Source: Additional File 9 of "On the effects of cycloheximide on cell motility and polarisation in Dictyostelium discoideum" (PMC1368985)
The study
The authors treat Dictyostelium amoebae with cycloheximide, a protein synthesis inhibitor, and test what it does to endocytosis, movement, signalling proteins and the actin cytoskeleton.

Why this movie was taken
It is the untreated control for the PI3K experiment. Aggregation-competent Ax2 (wild-type) amoebae expressing PI3K2-CFP settled on a chambered coverglass for about 10 minutes and were then challenged with a micropipette containing 1 µM cAMP, a chemoattractant. The micropipette comes in from the right. The caption title says without cycloheximide, but its text ends "in the presence of cycloheximide", probably a copying error. Single panel: confocal sections (60× objective) merged with DIC. The fluorescence is PI3K2-CFP, shown in green; DIC is described as grey, but the background looks blue in this file. One frame every 2 s, 100 frames, printed clock from 0 to 3 min 18 s. Scale bar 9 µm.

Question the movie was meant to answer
How is PI3K2-CFP distributed in an untreated amoeba exposed to a cAMP-filled micropipette, and does that distribution change over time?

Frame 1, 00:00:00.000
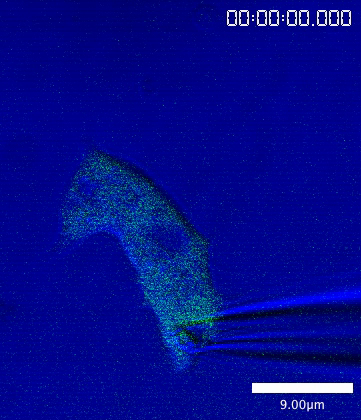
This aggregation-competent Dictyostelium amoeba reads cAMP through G-protein-coupled receptors, which other work finds spread fairly evenly over its surface. From that work, receptor signalling through G proteins and Ras activates PI3K. PI3K2 moves from the cytosol to the membrane facing the source and makes PIP3 there, while PTEN removes PIP3 at the sides and rear. PIP3 recruits PH-domain proteins and helps direct actin polymerisation, although cells can still chemotax without this pathway. PI3K2-CFP reports where the enzyme is, not whether it is active or how much PIP3 it makes. This untreated cell sets the baseline for asking whether blocking protein synthesis disturbs that recruitment.

At time zero the cell is already elongated, about 20 µm long, with one end lying at the micropipette tip and a broader opposite end drawn into a thin trailing point, perhaps a retraction fibre. PI3K2-CFP fills the cytoplasm as a grainy, mostly diffuse pool and is weaker in an oval mid-cell region, probably the nucleus or a vacuole. No continuous cortical rim is evident. The signal looks somewhat stronger next to the pipette, which could be early recruitment, but thicker cytoplasm or the pipette's DIC shadow, which alters the merged contrast, could also explain it.

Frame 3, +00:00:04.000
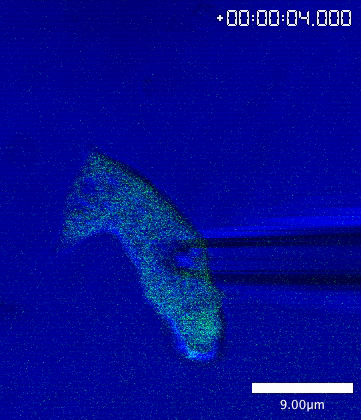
The amoeba keeps its existing polarity while the cAMP source lifts off one end and sweeps up past its flank. The pipette is clear of the end by 2 s and lies over mid-cell at 4 s, but it stays out of focus, so it is probably passing a little above the cell rather than being set down there. The end it left still holds more PI3K2-CFP than the body, most at its very tip at 2 s and less by 4 s, now without the pipette over it, so the pipette's DIC shadow alone cannot explain the earlier enrichment. By 4 s the signal is a broad cytoplasmic patch rather than a thin membrane rim, so thicker cytoplasm or a larger local pool of enzyme remains as likely as membrane recruitment.

That end has also changed from a narrow tip to a blunt, wider lobe, probably through local actin remodelling, although contact with the pipette could have deformed it. The opposite end hardly moves. No PI3K2-CFP accumulation is evident at the flank the source is passing. In other work, cAMP-driven recruitment takes several seconds, so its absence now says little about the cell's ability to reorient.

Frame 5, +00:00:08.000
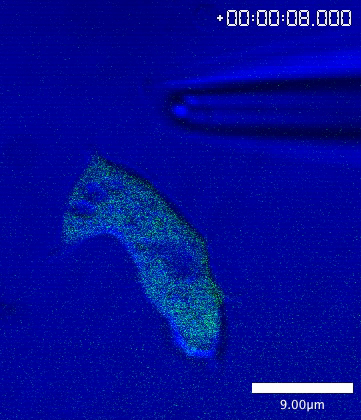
The amoeba keeps its old axis while the cAMP source moves again: the pipette leaves mid-cell by 6 s and now lies about 6-7 µm off the flank, nearer the broad end. It is not yet in sharp focus, so it is probably still being lowered and the gradient is still building. cAMP diffuses that far in well under a second, so once the source settles any further lag should come mostly from signalling and cytoskeletal steps. The newly facing flank shows neither a PI3K2-CFP rim nor a protrusion, so reorientation has not visibly begun.

At the lobed end, the PI3K2-CFP patch looks less concentrated and reaches further back into the cell. The enzyme may be dispersing as the local stimulus falls, but cytoplasmic flow or a small focus change could do the same, and the signal is noisy. The pale mid-cell oval persists without the pipette over it, supporting a nucleus or vacuole. Two round PI3K2-CFP-poor bodies in the broad end are now clearer, probably contractile vacuole bladders or endosomes.

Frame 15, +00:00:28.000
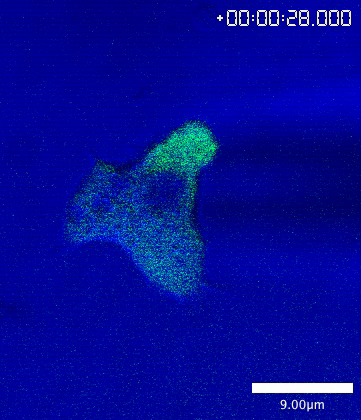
The amoeba replaces its old front with a new one on the flank facing the cAMP source, and here the edge moves before PI3K2-CFP visibly gathers. The pipette reaches that side at 6-8 s and is sharp by 10 s. In DIC a small clear bulge lifts from the flank at 14 s and is obvious by 16 s, while PI3K2-CFP inside it is only at body level. By 18 s the bulge is enriched, about 8 s after sharp focus and 12 s after the pipette first came to this side. It then extends as a pseudopod about 5-6 µm in 10 s, presumably driven by actin assembly. The first bulge may be a hyaline or bleb-like protrusion that the enzyme enters afterwards, although weak recruitment could be lost in the noise.

PI3K2-CFP fills the whole pseudopod rather than outlining its membrane. Enzyme binding to the dense actin network could explain this, as could organelle-free cytoplasm or greater thickness there. Without a volume marker, membrane recruitment is not proven.

The former lobe loses its enrichment and retracts about 5 µm, while the broad end stays put, probably still adhering. The pale oval moves to the pseudopod's base, suggesting that the cell body follows. The pipette is out of focus by 26 s, probably lifted again.

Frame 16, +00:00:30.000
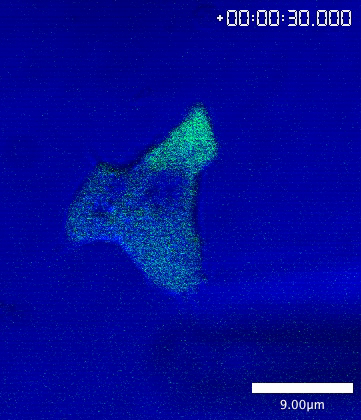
The amoeba keeps driving its new front as the cAMP source leaves. The out-of-focus pipette now lies beyond the opposite end, apparently the former front, yet the pseudopod still grows there. Its rounded tip becomes a narrow point that advances about 1.5 µm in 2 s, a little faster than its earlier average. Growth is confined to one corner, while the side that faced the pipette barely moves, so actin assembly is probably concentrating at that corner. Cytoplasmic pressure, or fluid movement from the shifting pipette, could also reshape the tip.

PI3K2-CFP stays enriched through the pseudopod and extends into the new point, still without a distinct membrane rim. This persistence fits signalling and actin that outlast the local stimulus briefly, but residual cAMP may remain. The end nearest the pipette shows no enrichment or clear protrusion. Given the earlier 8-12 s lag, and with the pipette's height unknown, that is expected rather than a failure to respond.

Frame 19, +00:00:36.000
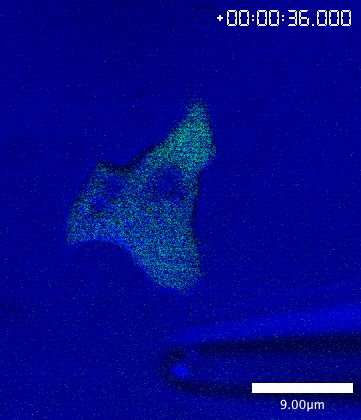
The amoeba is shutting down its flank pseudopod now that the cAMP source has gone, but it has not yet built a replacement. Over 6 s the tip gains only about 0.5 µm, nearly all of it in the first 4 s, then stops without clearly retracting. Actin assembly there has probably fallen until it only balances retraction.

PI3K2-CFP fades steadily through the pseudopod, by about a third, while the cell body first holds its signal and then dims by only about a tenth. Bleaching or a general loss of focus could account for the shared part of this decline but not for the steeper fall in the pseudopod, so enzyme is probably leaving it. The body does not visibly gain what the pseudopod loses, so return to the cytosolic pool is inferred rather than seen. Thinning of the pseudopod could also contribute. Because the decline starts while the tip is still creeping forward, loss of enzyme may accompany or precede the stall.

The pipette comes into focus about 7 µm beyond the opposite end as it is lowered, so the local gradient there is probably steepening only now. That end shows no bulge or clear PI3K2-CFP enrichment, still within the earlier 8-12 s lag if the effective stimulus began during this descent.

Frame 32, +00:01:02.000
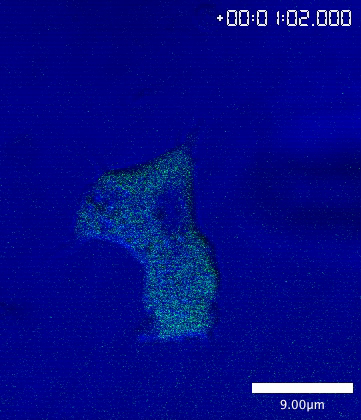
The amoeba reverses its front: the end facing the lowered cAMP source becomes the leading edge while the old flank pseudopod withdraws. The pipette is sharp only by 40 s, when that end has begun to creep outward but shows no enrichment. At 42 s a faint PI3K2-CFP rim appears on one side of the end, and by 44 s a clear band runs along its edge. That is 2-4 s after sharp focus and 12-14 s after the pipette first reached that side. The band is brighter than the cytoplasm behind it, which favours cortical recruitment over simple thickness more strongly than earlier frames did.

The new front advances about 4-5 µm by 54 s, presumably by actin assembly, and the enzyme concentrates at its tip. Meanwhile the old pseudopod shortens by about 4 µm to a point with a fine retraction fibre, probably by myosin II contraction.

By 54 s the pipette is lifting, and by 56 s it lies out of focus beside the flank. The front then stalls and flattens as PI3K2-CFP declines toward the body level, so recruitment again follows the stimulus reversibly. The newly facing flank has not visibly responded, as expected this early.

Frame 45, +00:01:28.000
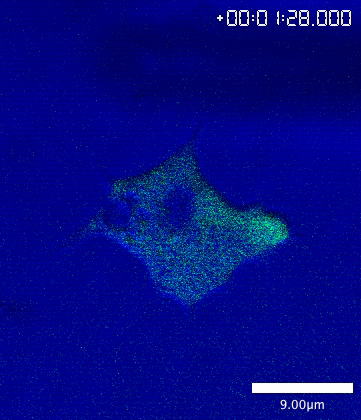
The amoeba turns its front a third time, now toward the flank facing the lowered cAMP source. PI3K2-CFP is still diffuse at 1:06, as the pipette nears focus, although a tiny nub already stands on the shoulder near the old front. By 1:08 that shoulder is strongly enriched and bulging, just as the pipette becomes sharp but about 12 s after it first moved to this side. By 1:10 a second patch is clear beside the pale oval. This one is a thin band on membrane that has barely moved, which favours cortical recruitment at or before the start of protrusion, whereas at the shoulder enzyme and protrusion rise together.

Both patches become pseudopods, whose notch fills by 1:20 to give one broad front. The pseudopod nearer the old front leads, although the other lies closer to the pipette; residual polarity may favour it. The old front withdraws about 3 µm and the broad end draws out a retraction fibre, probably through myosin II contraction.

After the pipette lifts, by 1:22, PI3K2-CFP weakens along the flank first, persists at the tip and then dims there as advance stops at about 1:26-1:28.

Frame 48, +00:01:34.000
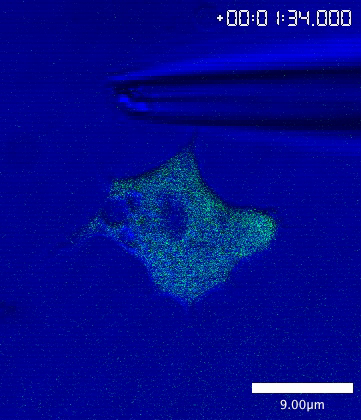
The amoeba is dismantling its third front while the cAMP source comes down on another side, so it again loses one leading edge before showing a new one. The stalled pseudopod now retracts steadily, by about 1 µm in 6 s, and its tip becomes blunter. Actin assembly there has probably fallen below the rate of disassembly and contraction. Withdrawal is under way by 1:30, while the pipette is still out of focus. Loss of the old stimulus is therefore a likely trigger, although cAMP from the descending pipette could contribute.

PI3K2-CFP fades at the tip while the body gains signal, as expected if enzyme returns to the cytosol. Some enrichment remains as the tip retreats, so the enzyme's presence alone does not sustain protrusion.

By 1:34 the pipette is almost in focus, with its open tip about 8 µm from the side between the vacuole-rich broad end and the fibre-tipped corner. That side shows no PI3K2-CFP band or bulge, still within the usual lag.

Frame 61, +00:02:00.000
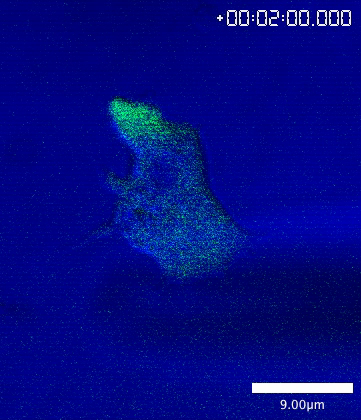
The amoeba builds its fourth front, with PI3K2-CFP enrichment about as strong as at the first and third. By 1:38, about 2 s after the pipette becomes sharp and 12 s after it first moved this way, PI3K2-CFP marks the fibre-tipped corner. By 1:40 it forms a band along the facing side while that edge has barely moved, so recruitment again seems to come at or before protrusion.

By 1:48 the band has condensed into one pseudopod, which extends about 4 µm in 12 s toward the pipette's open tip. The fibre-tipped corner, closer to the shaft, loses its early enrichment, as if one site outcompetes the other. Approaching the source probably steepens the stimulus and reinforces recruitment. The enzyme fills the pseudopod, so thickness or actin-rich cytoplasm may contribute. The whole cell dims abruptly at 1:38, before the pseudopod fills, and the body partly recovers as the front grows; a focus or detection change explains that better than depletion of the pool.

The third front loses its enrichment and withdraws, while the presumed nucleus follows the new front by about 4 µm. At 2:00 the pipette is out of focus beyond the opposite end, yet enrichment persists and that end has not responded.

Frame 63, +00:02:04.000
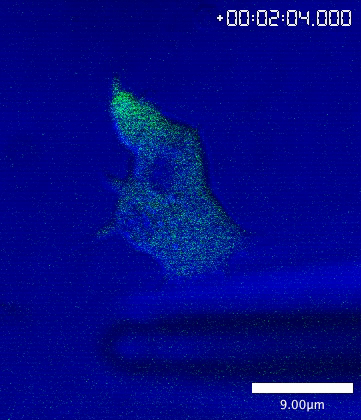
The amoeba is winding down its fourth front as the cAMP source reappears beyond the opposite end. The front narrows: its inner shoulder, on the side away from the vacuoles, draws in, while growth continues only at the outer corner. That corner sharpens by 2:02 and by 2:04 carries a thin spike reaching nearly 2 µm past the 2:00 edge. Because it lies beyond the old outline, it is probably a filopodium-like actin protrusion rather than a retraction fibre. The first pseudopod also sharpened to a point as its stimulus left.

PI3K2-CFP fades from the shoulder and pseudopod base first and remains strongest just behind the spike, which itself carries little signal. Enzyme is probably returning to the cytosol, although the narrowing pseudopod may also be thinner.

The pipette comes toward focus by 2:04, with its tip about 8-9 µm from the opposite end. That end shows no PI3K2-CFP band or protrusion, as expected this early. The vacuole-side fibre keeps its length and attachment in DIC; only the PI3K2-CFP inside it drops by 2:02 and returns at its base by 2:04, so cytoplasm is probably moving in and out of a fibre that still holds the substrate.

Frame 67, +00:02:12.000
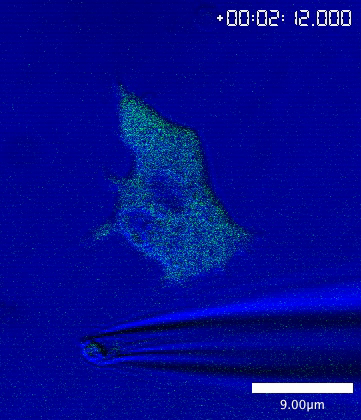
The amoeba has nearly dissolved its fourth front but has not yet built a fifth, so it again passes through a stage with little visible PI3K2 polarity. PI3K2-CFP falls fastest from 2:04 to 2:08 and is close to body level by 2:12, while the body holds or slightly gains signal. Return of enzyme to the cytosol explains this better than bleaching, which should dim both. The pseudopod narrows and its tip draws back about 0.5 µm, with the spike shortening, so contraction and disassembly probably now exceed actin assembly.

The presumed nucleus shifts about 1.5 µm back from that front, perhaps as cytoplasm flows out of it. The vacuole-side fibre persists and its base fills with more PI3K2-CFP, as if cytoplasm is entering it.

The source is sharp by 2:08, about 9 µm from the opposite end. That end creeps outward by under 0.5 µm but shows no clear PI3K2-CFP band, still within the usual lag.

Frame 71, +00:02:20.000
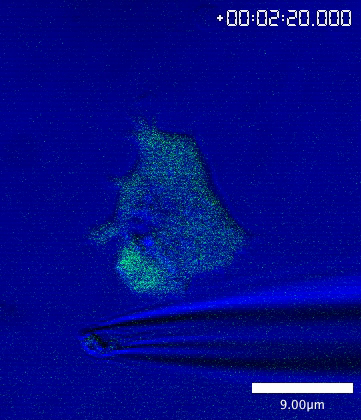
The amoeba has committed to a fifth front, beside the vacuoles on the side facing the cAMP source's open tip. By 2:14, PI3K2-CFP marks a thin band along this edge before any clear bulge, again favouring cortical recruitment at or before protrusion. This comes about 6 s after the pipette became sharp and 10 s after it neared focus, within the earlier range of lags. The band strengthens by 2:16, with another patch at the adjoining corner. The edge between them then bulges about 2.5-3 µm by 2:20, probably through rapid actin assembly. PI3K2-CFP fills this blunt lobe, but a signal-poor zone with small vacuoles separates it from the body, so enzyme is probably being retained there rather than just flowing in.

The old front withdraws about 3 µm, fastest after 2:16, probably through myosin II contraction. The body dims as the lobe brightens, consistent with enzyme redistribution, though focus or bleaching may contribute. The vacuole-side projection broadens, so it may not be a simple retraction fibre.

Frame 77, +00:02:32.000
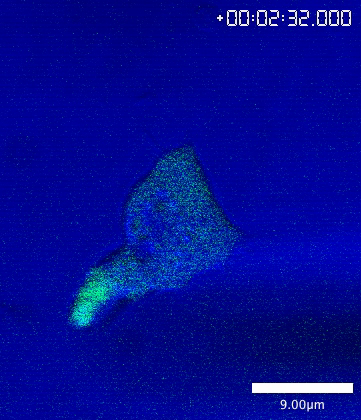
The amoeba narrows its fifth front from a blunt lobe into a finger that reaches the cAMP source, advancing about 5-6 µm in 12 s, fairly steadily. From 2:22 a PI3K2-CFP-poor protrusion grows ahead of the bright lobe, and by 2:28 it is a clear finger with the enzyme concentrated behind it. This could be a hyaline protrusion, actin- or pressure-driven, that the enzyme has not yet entered. Equally, it could be rising toward the pipette, out of the confocal section. Enzyme appears at the tip by 2:30 and fills the finger by 2:32, just as the pipette lifts. So sudden a change makes a return into the section plausible, though rapid recruitment or inflow may also contribute.

The cell meanwhile withdraws its competing edges. The vacuole-side projection is absorbed by about 2:24, and the old front retreats about 3 µm and loses its spikes, probably through myosin II contraction. Only the corner on the shaft side largely holds, perhaps still adhering.

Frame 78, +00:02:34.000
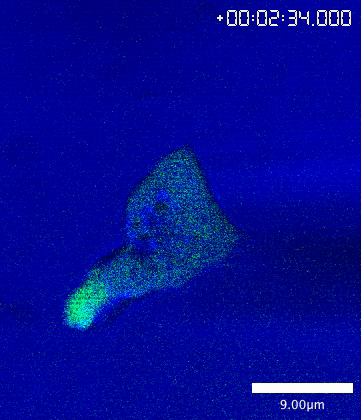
The amoeba keeps its fifth front rich in PI3K2-CFP just after the cAMP source lifts, but spreads it sideways rather than extending it. Within 2 s the finger swells into a blunt club, its outer side moving out by about 0.8 µm while the tip gains only about 0.3 µm. Without a nearby source to focus growth, actin assembly has probably spread around the tip. Equally, a finger raised toward the pipette could be settling and flattening onto the coverslip. The first and fourth fronts sharpened as their stimulus left, so blunting is not this cell's fixed response to losing it.

PI3K2-CFP still fills the club, so its appearance at the tip was not a single-frame flicker, although this does not separate recruitment from return into the section. Its persistence fits the brief signalling memory seen earlier.

The out-of-focus pipette is shifting toward the shaft-side flank, where no PI3K2-CFP band or bulge appears, as expected this early.

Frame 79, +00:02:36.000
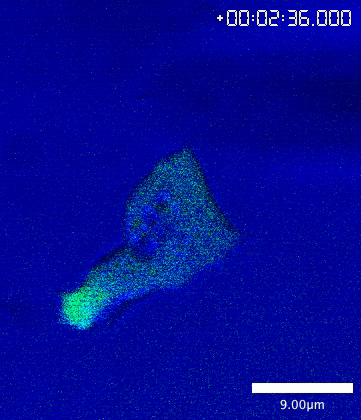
The amoeba has almost stopped advancing its fifth front, yet the club still holds its PI3K2-CFP 4 s after the source lifted. The bright zone draws in slightly from behind, by about 0.3 µm, while the end brightens to the strongest signal so far, and the enriched area does not shrink. This is a shift toward the end of the club rather than a clear loss of enzyme. Cytoplasmic flow, settling of the finger onto the coverslip or recruitment persisting at the tip could each produce it.

The tip gains no clear length, and its outer side moves out by only about 0.3 µm. That margin becomes ragged, perhaps with small actin-rich projections, although they are near the noise level. Spreading has therefore slowed, but retraction has not begun.

The out-of-focus pipette continues its move beyond the shaft-side flank, toward the far corner. That flank stays smooth, with no PI3K2-CFP band, as expected before the source has been lowered.

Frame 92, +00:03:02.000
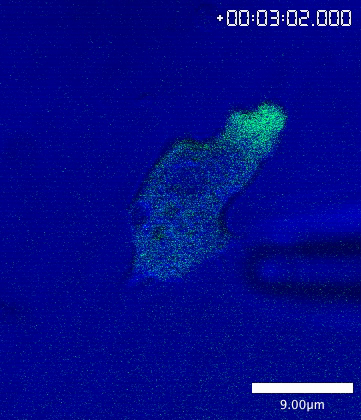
The amoeba replaces its fifth front with a sixth, almost at the opposite end. PI3K2-CFP leaves the old front first: it has faded clearly by 2:40 and is only about 1.4 times the body by 2:44, just as the source becomes sharp on the other side. The body dims too over these seconds, but less, so the enzyme is probably redistributing. The old front shortens by well under 1 µm until then. Retraction, about 7 µm to a fine-tipped rear, comes mostly after 2:48, when the new front exists. Most enzyme loss therefore precedes withdrawal, and tension or competition from the new front, with myosin II, may drive it.

At 2:46, about 2 s after the source is sharp, a thin weak band marks the facing flank with almost no movement of the edge. By 2:48 it is a strongly enriched bulge, while the nearby pointed corner carries only a fainter rim on its far side. The bulge extends about 6 µm in 10 s, reaching the pipette, while the presumed nucleus lies near its base.

At 3:02 the source is out of focus beside the shaft-side corner, which shows no response. The front has advanced about 2 µm more, yet PI3K2-CFP is already weakening, first at its base.

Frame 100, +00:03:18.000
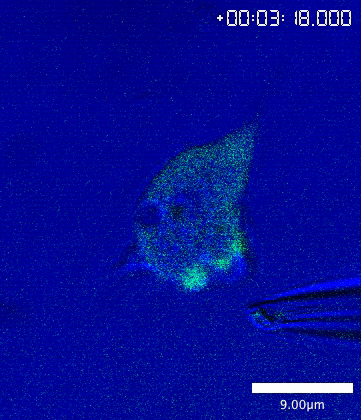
The amoeba abandons its sixth front and starts a seventh beside the relowered cAMP source, recruiting PI3K2-CFP to several competing sites. The old front gains under 1 µm by 3:04. Its enzyme falls steeply from 3:06, is still nearly twice the body at 3:08 and approaches body level only at about 3:14. It holds its length until about 3:10, then withdraws about 3 µm to a fine-tipped point, probably through myosin II contraction. Most of the enzyme loss again precedes retraction, though some remains as withdrawal begins.

By 3:12, 2 s after the source is sharp but about 10 s after it reached this side, PI3K2-CFP marks the shaft-side corner, which rounds up. By 3:18 three patches line this edge, and a later one, farther along, is brightest and bulging, so no single front has won. A PI3K2-CFP-poor lobe lies outside the corner patches. It may be a bleb, with enzyme held at the old cortex, or a protrusion outside the confocal section.

Across the movie, this untreated cell repeatedly relocates PI3K2-CFP toward cAMP within seconds, reversibly, though signal within full pseudopods does not by itself prove membrane binding.

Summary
The amoeba carries a reusable pool of PI3K2-CFP that it moves between cytosol and whichever side faces cAMP. Other work links receptors to PI3K through G proteins and Ras [PMC4859573]; this movie shows only where the enzyme and cell edge go. At 0 s the enzyme is mostly diffuse, with modest enrichment near the pipette. As the source is moved, six enriched fronts become established, with enrichment first visible at about 0:18, 0:42, 1:08, 1:38, 2:14 and 2:46, and a seventh is starting at 3:12-3:18. Enrichment appears 0-8 s after the pipette is in sharp focus, or about 10-14 s after it first reaches that side. Pseudopods then extend several micrometres, presumably by actin assembly. When the source leaves, enzyme fades within seconds, often from the base first, and the cell withdraws the old front, probably through myosin II contraction. Such fading fits other work, in which Ras activation at the front is suppressed when cAMP falls [PMC4272253]. The presumed nucleus sometimes follows. Between fronts, as at 1:36 and 2:12, the enzyme is nearly uniform, so the cell can reset its polarity and respond again.

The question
PI3K2-CFP is mostly cytosolic away from the stimulus and concentrates at the side facing cAMP. This distribution changes repeatedly and reversibly: compare 0:00 with 0:30, 2:00, 2:36 and 3:18. The movie answers clearly that the enzyme relocates, but only partly where it binds. Thin bands at 0:42-0:44, 1:10, 1:40, 2:14 and 2:46, before much protrusion, favour cortical recruitment. Signal filling whole pseudopods could also reflect thickness or organelle-free cytoplasm. There is one cell, no volume marker and no pipette without cAMP, and enzyme location does not report activity. Treating it as untreated relies on the caption's title; the companion cycloheximide-treated cell (Additional file 8) is much rounder and recruits PI3K more weakly, though still toward the pipette, which fits that reading without proving it.

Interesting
1. PI3K2-CFP fills pseudopods (0:30, 2:00) instead of staying in a rim, whereas in the companion untreated movie CRAC draws a sharp rim (Additional file 7). Poor resolution is therefore an unlikely reason, although the cells differ. PI3K2 may bind the dense actin network there. Confidence is low to moderate. A co-expressed cytosolic volume marker, an actin reporter and latrunculin treatment would test this.

2. Most enzyme loss precedes most retraction at the fifth and sixth fronts (2:38-2:48, 3:06-3:12), so a front may lose its signal before contraction or competition pulls it in. The order is well supported there, but cause is not; at the third front, and partly at the sixth, some enzyme remained during withdrawal. Imaging PIP3, actin and myosin II together, with PI3K inhibition or myosin II-null cells, would help.

3. Protrusion can lead the enzyme. The first front began as a clear bulge with only body-level PI3K2-CFP (0:14-0:16), an enzyme-poor finger led the fifth (2:22-2:28), and an enzyme-poor lobe lies outside the corner patches at 3:18. These may be blebs or hyaline protrusions that form before enzyme enters. Confidence is low to moderate, because parts could lie outside the confocal section. Fast z-stacks with membrane and actin markers would distinguish these.

